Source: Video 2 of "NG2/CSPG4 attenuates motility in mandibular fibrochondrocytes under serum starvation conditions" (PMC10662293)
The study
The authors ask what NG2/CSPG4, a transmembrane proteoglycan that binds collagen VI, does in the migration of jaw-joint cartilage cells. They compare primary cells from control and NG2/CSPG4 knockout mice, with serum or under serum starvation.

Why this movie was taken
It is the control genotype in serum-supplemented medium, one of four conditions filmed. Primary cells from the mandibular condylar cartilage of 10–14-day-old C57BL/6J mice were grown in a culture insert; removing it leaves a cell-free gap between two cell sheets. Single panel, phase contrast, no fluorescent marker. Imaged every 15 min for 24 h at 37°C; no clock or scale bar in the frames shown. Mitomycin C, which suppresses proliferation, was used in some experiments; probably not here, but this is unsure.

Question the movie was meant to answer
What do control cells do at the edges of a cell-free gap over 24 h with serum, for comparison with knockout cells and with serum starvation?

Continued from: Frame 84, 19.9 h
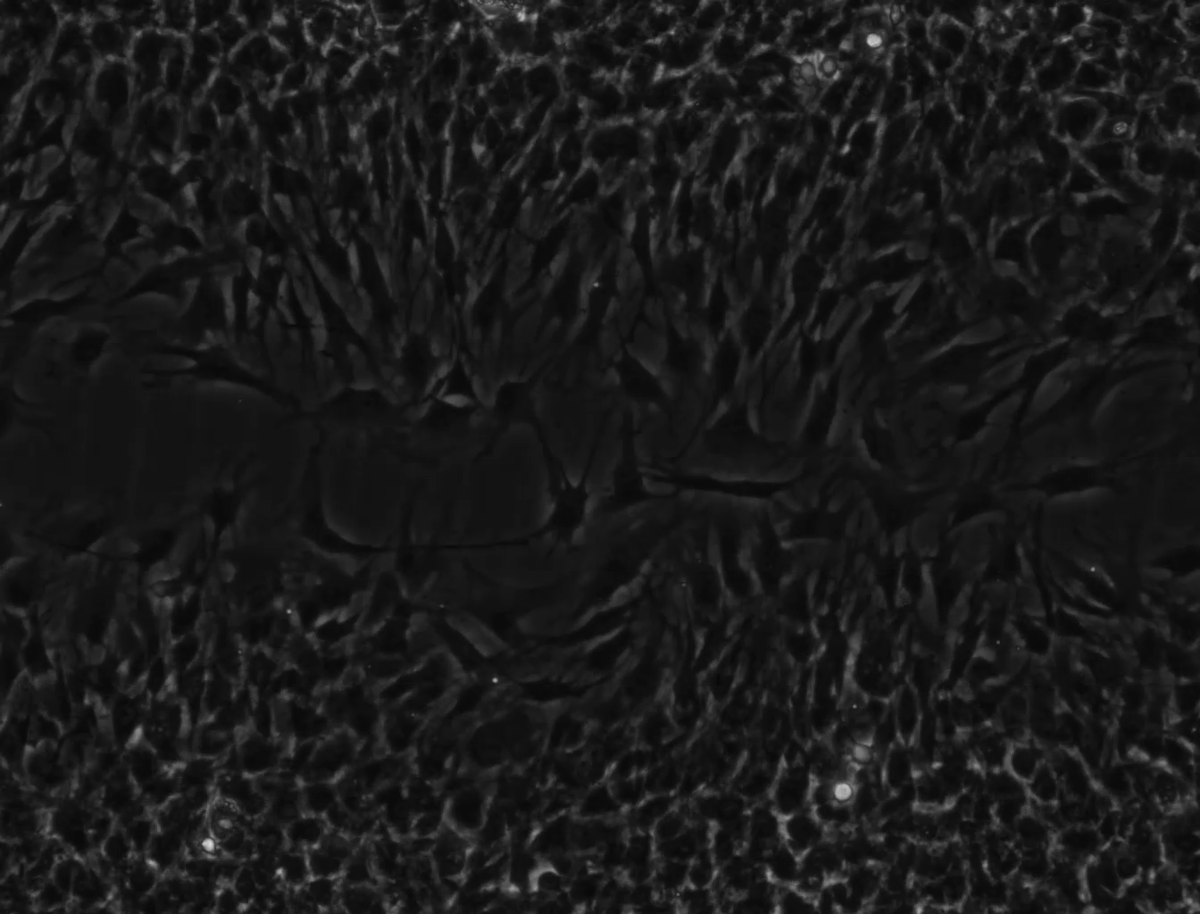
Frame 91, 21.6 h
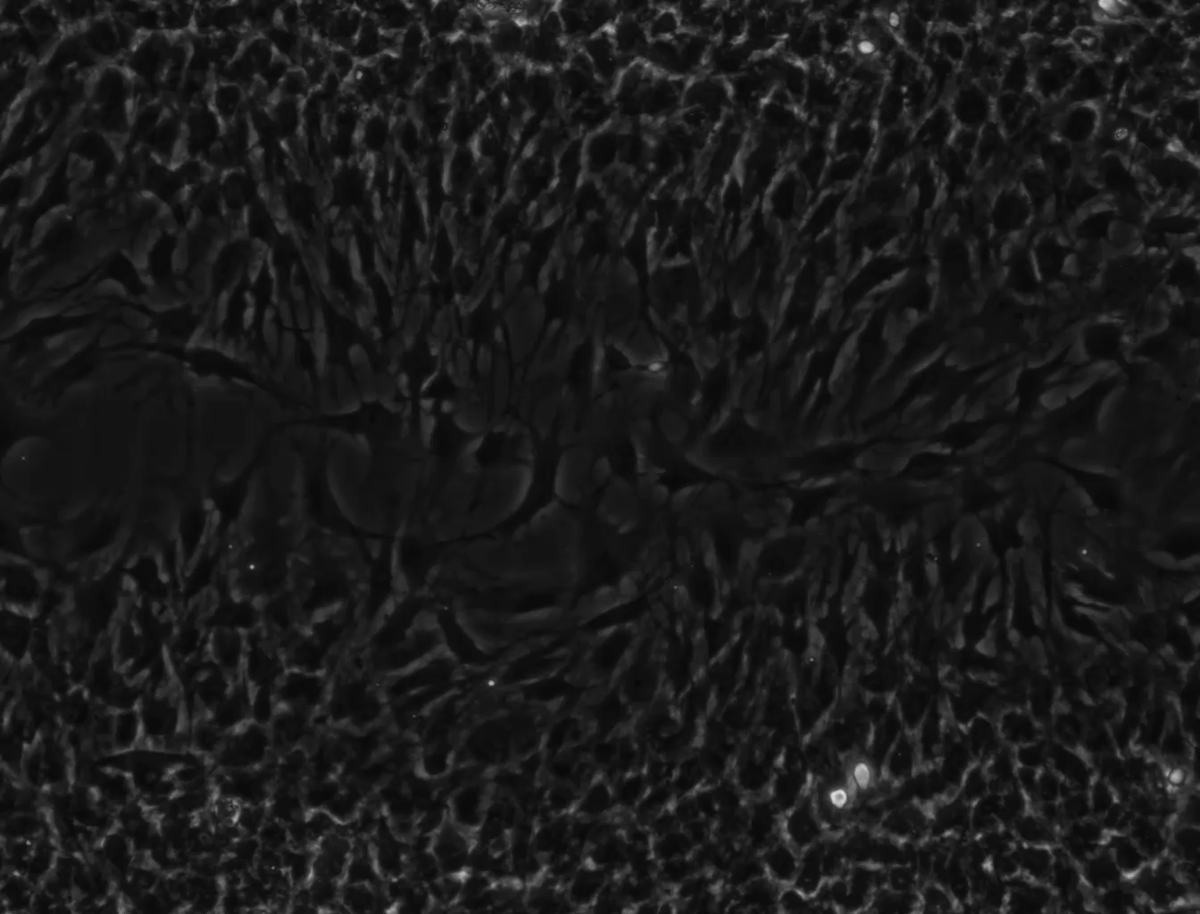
The fibrochondrocytes are knitting the sheets together on one side of the bridge while they fill the pocket on the other, which loses about half its open area. Along the nearly joined stretch, the long spindle-shaped cell shortens and broadens into a star shape, and neighbours from both sheets elongate along the seam, probably because contact limits forward protrusion and redirects movement sideways. Upper cells push bodies and curved lamellae into the pocket, and its sharp lower edge blurs while holding its position. The forked leader draws out along the pocket's side, so it now frames the space more than it crosses it. The widest opening also keeps closing, by roughly a quarter in area, as processes and lamellae enter from both sides.

Division continues beside the bridge: an upper-sheet cell is round at 20.4 h, cleaved at 20.6 h and flattened by 21.1 h, leaving a bright seam between probable daughters. Deeper cells in both sheets do the same.

The fading compact cell is bright again by 21.6 h, so my inference of death from its fading was premature.

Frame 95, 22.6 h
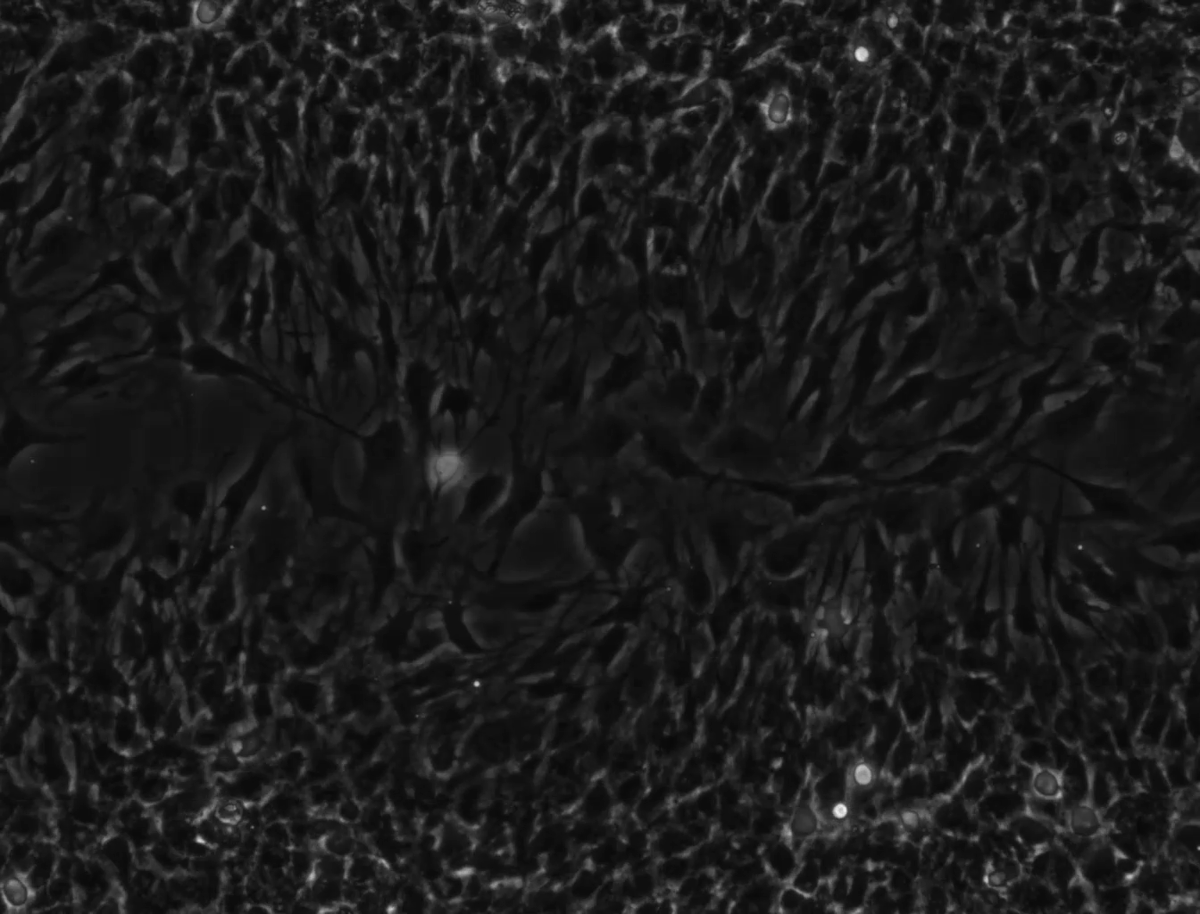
The fibrochondrocytes now largely fill the enclosed pocket beside the bridge, while the wider opening keeps narrowing. Upper cells push bodies and broad lamellae across the pocket between 21.8 and 22.3 h, and its smooth lower edge becomes indistinct. That edge was therefore not a lasting barrier; its tension probably relaxed as incoming cells met and overlapped it, though phase contrast cannot separate overlap from new junctions. At the wider opening, which loses about another quarter of its area, lower-sheet cells move bodies and processes inward, while the margin-aligned upper cell draws out into a long, straight process, probably under tension.

Proliferation persists. A cell behind the joined seam is round at 21.8 h, lobed at 22.1 h and flattened by 22.3 h, while a deeper lower cell rounds and becomes lobed over a similar time. Several more are round at 22.6 h in both sheets. One bright, round cell appears in the former pocket by 22.6 h, probably entering mitosis, but without cleavage, detachment remains possible. Closing the gap has not visibly stopped division.

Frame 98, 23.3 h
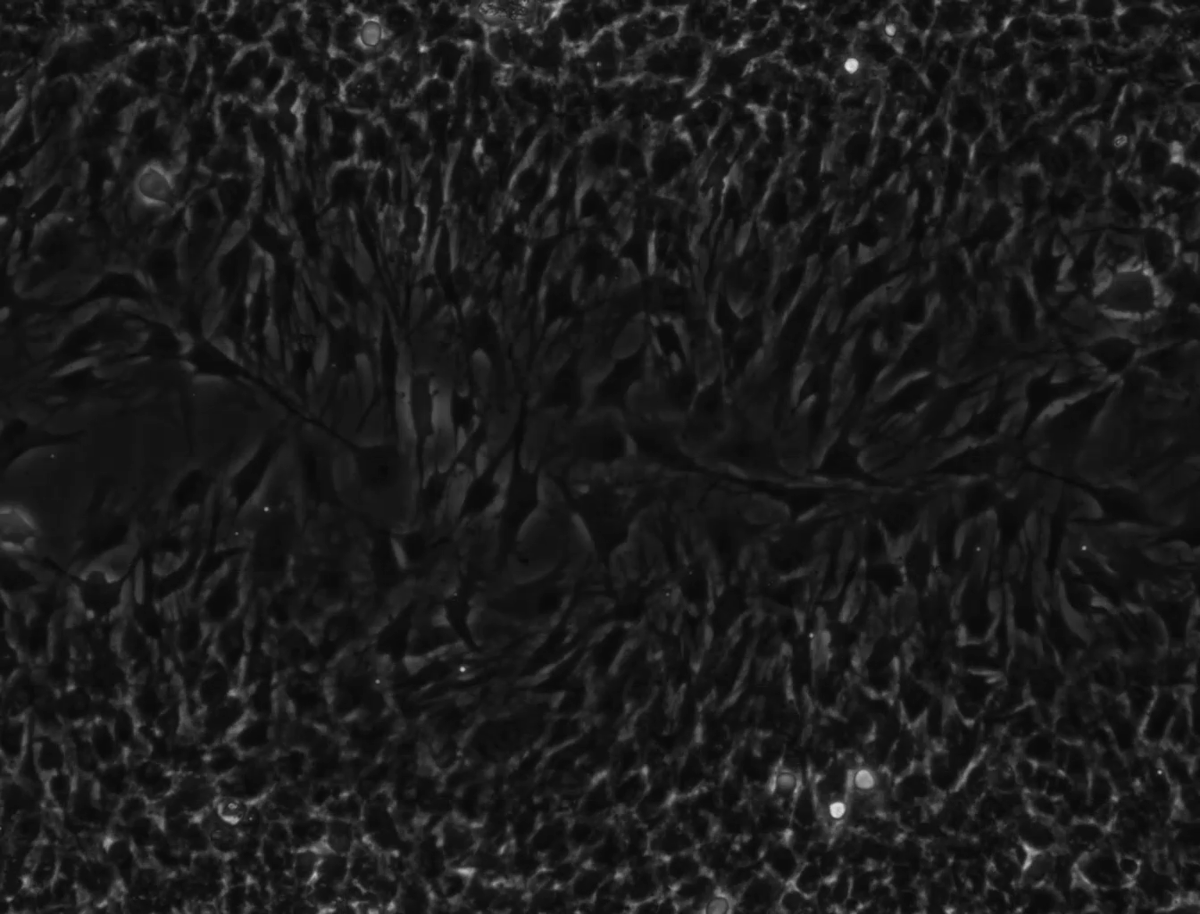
The fibrochondrocytes remain in active division as the gap closes, and the round cell in the former pocket was indeed mitotic. It is lobed by 22.8 h, loses its rounded form by 23.0 h and is replaced by elongated, spread cells by 23.3 h. The daughters thus probably help occupy newly covered ground, and their quick alignment with their neighbours suggests that crowding or shared adhesions guide respreading. Most of the other round cells flatten back into their sheets over the same interval.

New cells round up as those finish: two in the upper sheet by 23.3 h, and one at the margin of the remaining opening. Beside the opening's far end, another cell draws in and leaves bright borders around it, probably starting mitotic rounding too, though none of these has cleaved.

Closure itself is slow. The widest opening barely shrinks, still bordered by the long, straight upper-sheet process, while the joined seam stays continuous. Cells that frame space rather than enter it probably leave this last part open.

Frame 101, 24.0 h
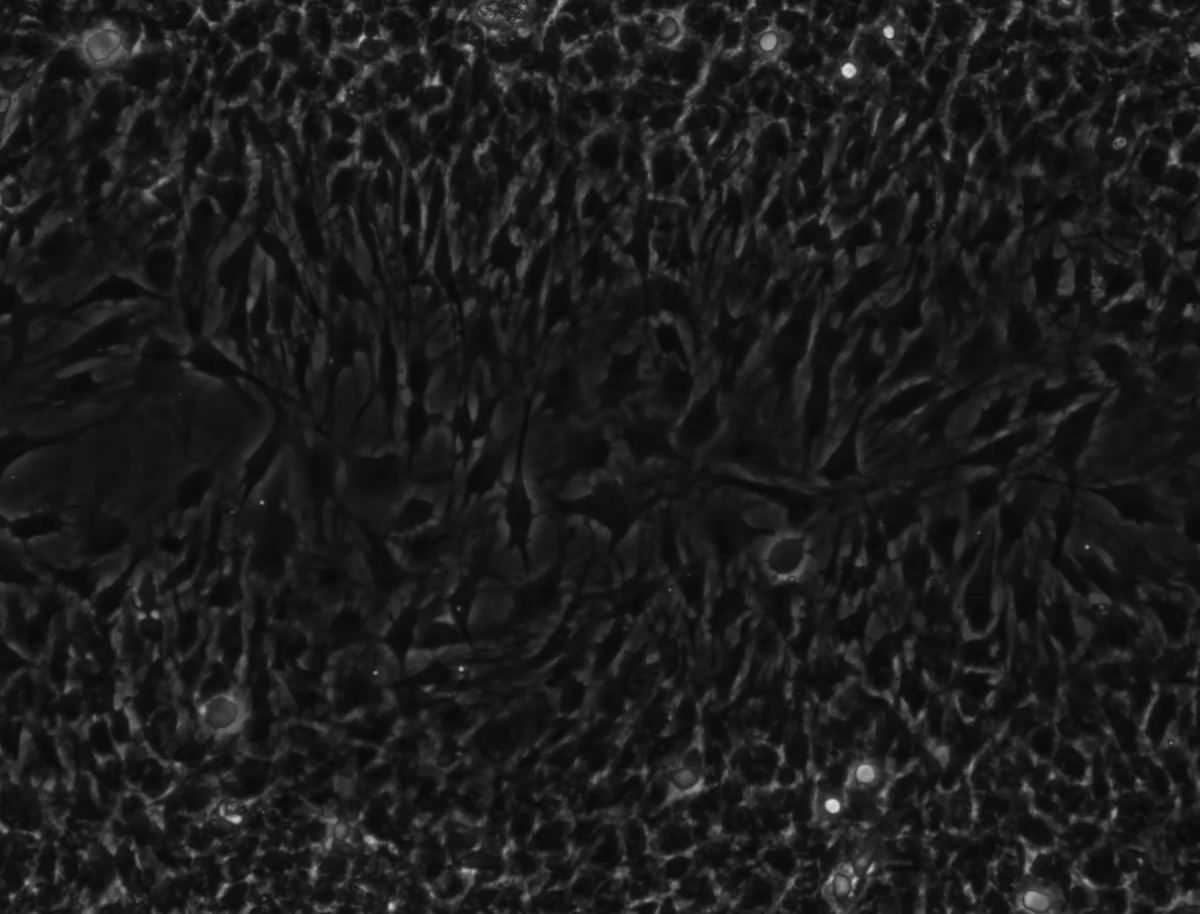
The fibrochondrocytes end the film with the sheets joined along most of the front, one small opening still unfilled, and mitosis continuing. The round cell at that opening's margin was indeed dividing: it is lobed with radiating strands at 23.5 h, and spread cells occupy the edge by 23.8 h. Two upper-sheet cells and one near the far end of the joined region follow similar courses. Among the packed upper cells by the bridge, an elongated cell appears pinched into two by 23.8 h without having fully rounded, perhaps because neighbours or persistent adhesions confine it. Another cell beside the seam is round by 24.0 h.

At the opening, a lower-sheet cell lengthens along the straight upper process, and together they form a smooth, concave edge by 24.0 h, probably shaped by contractile tension. The space still loses about a fifth of its area as lamellae reach in, so framing slows but does not stop closure, and only a few hundredths of the starting gap remain open. With serum, control cells thus nearly close the gap in 24 h, but because division persists throughout most of the film, closure alone cannot measure migration.

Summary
Mandibular fibrochondrocytes close the gap by crawling as two loosely connected sheets, while division adds cells. Edge cells start packed and flatten within about half an hour. By 3.1 h they advance behind broad, lamellipodium-like skirts, probably driven by Rac and branched actin, with adhesion and myosin contraction bringing up the bodies. By 6.2 h cells several rows back loosen and elongate, through pull, freed space or both. The gap is roughly half its starting area by 9.4 h and about a third by 13.4 h. The forked leader ahead of the lower sheet alternates extension, stalling and partial tail release.

Clear divisions begin by about 5 h, become common after 8 h and continue to the end; cells round, cleave and respread, usually within an hour. Opposing cells nearly bridge the middle by 17.0 h, and contact probably redirects protrusion sideways. A pocket enclosed by 19.9 h largely fills by 22.6 h. At 24.0 h the sheets are joined along most of the front, and one shrinking opening remains, so that only about 2–3% of the starting gap is still open.

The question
With serum, control fibrochondrocytes at both edges spread, polarise, advance with followers, divide and nearly close the gap in 24 h. The movie answers this clearly for this field: 0.0 h shows empty space between packed margins, 9.4 and 13.4 h show advance from both sides with dividing cells, 19.9 h shows bridging, and 24.0 h shows near closure. It only partly separates causes. The advance in the first 3 h, about a tenth of the gap, precedes clear division, which supports crawling, but most closure mixes migration with proliferation. It cannot by itself show what NG2/CSPG4 or serum contributes. In the companion serum-free film of control cells, about three quarters of the gap is still open at 24 h and cells enter it largely one by one, which suggests that serum matters; one field per condition needs replicates and measured speeds.

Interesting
Division can renew the front. Around 14.4–15.4 h an exposed cell divides and its gap-side daughter crawls out ahead, whereas the division at 17.3–18.0 h launches no leader. Open space may favour the outer daughter. The events are clear, the rule uncertain; track many divisions and label retraction fibres and adhesions.

A leader reverses after apparent contact. It nearly reaches the upper sheet by 17.0 h, then moves about a cell length back by 19.9 h, suggesting contact inhibition or pull from old anchors. The cell can be followed throughout, so the reversal is sure, but its cause is not; image membrane and adhesion markers, then cut single processes by laser.

Smooth concave edges frame the last spaces. The pocket's edge at 19.9 h dissolves as cells enter, while a similar edge borders the opening at 24.0 h. In other cells, concave fronts assemble actin cables that pull the edge forward (PMC10482382), so these edges may outline space, help close it, or both. The shape is clear, tension a guess; label actin and myosin, test recoil by laser cutting, and film longer.

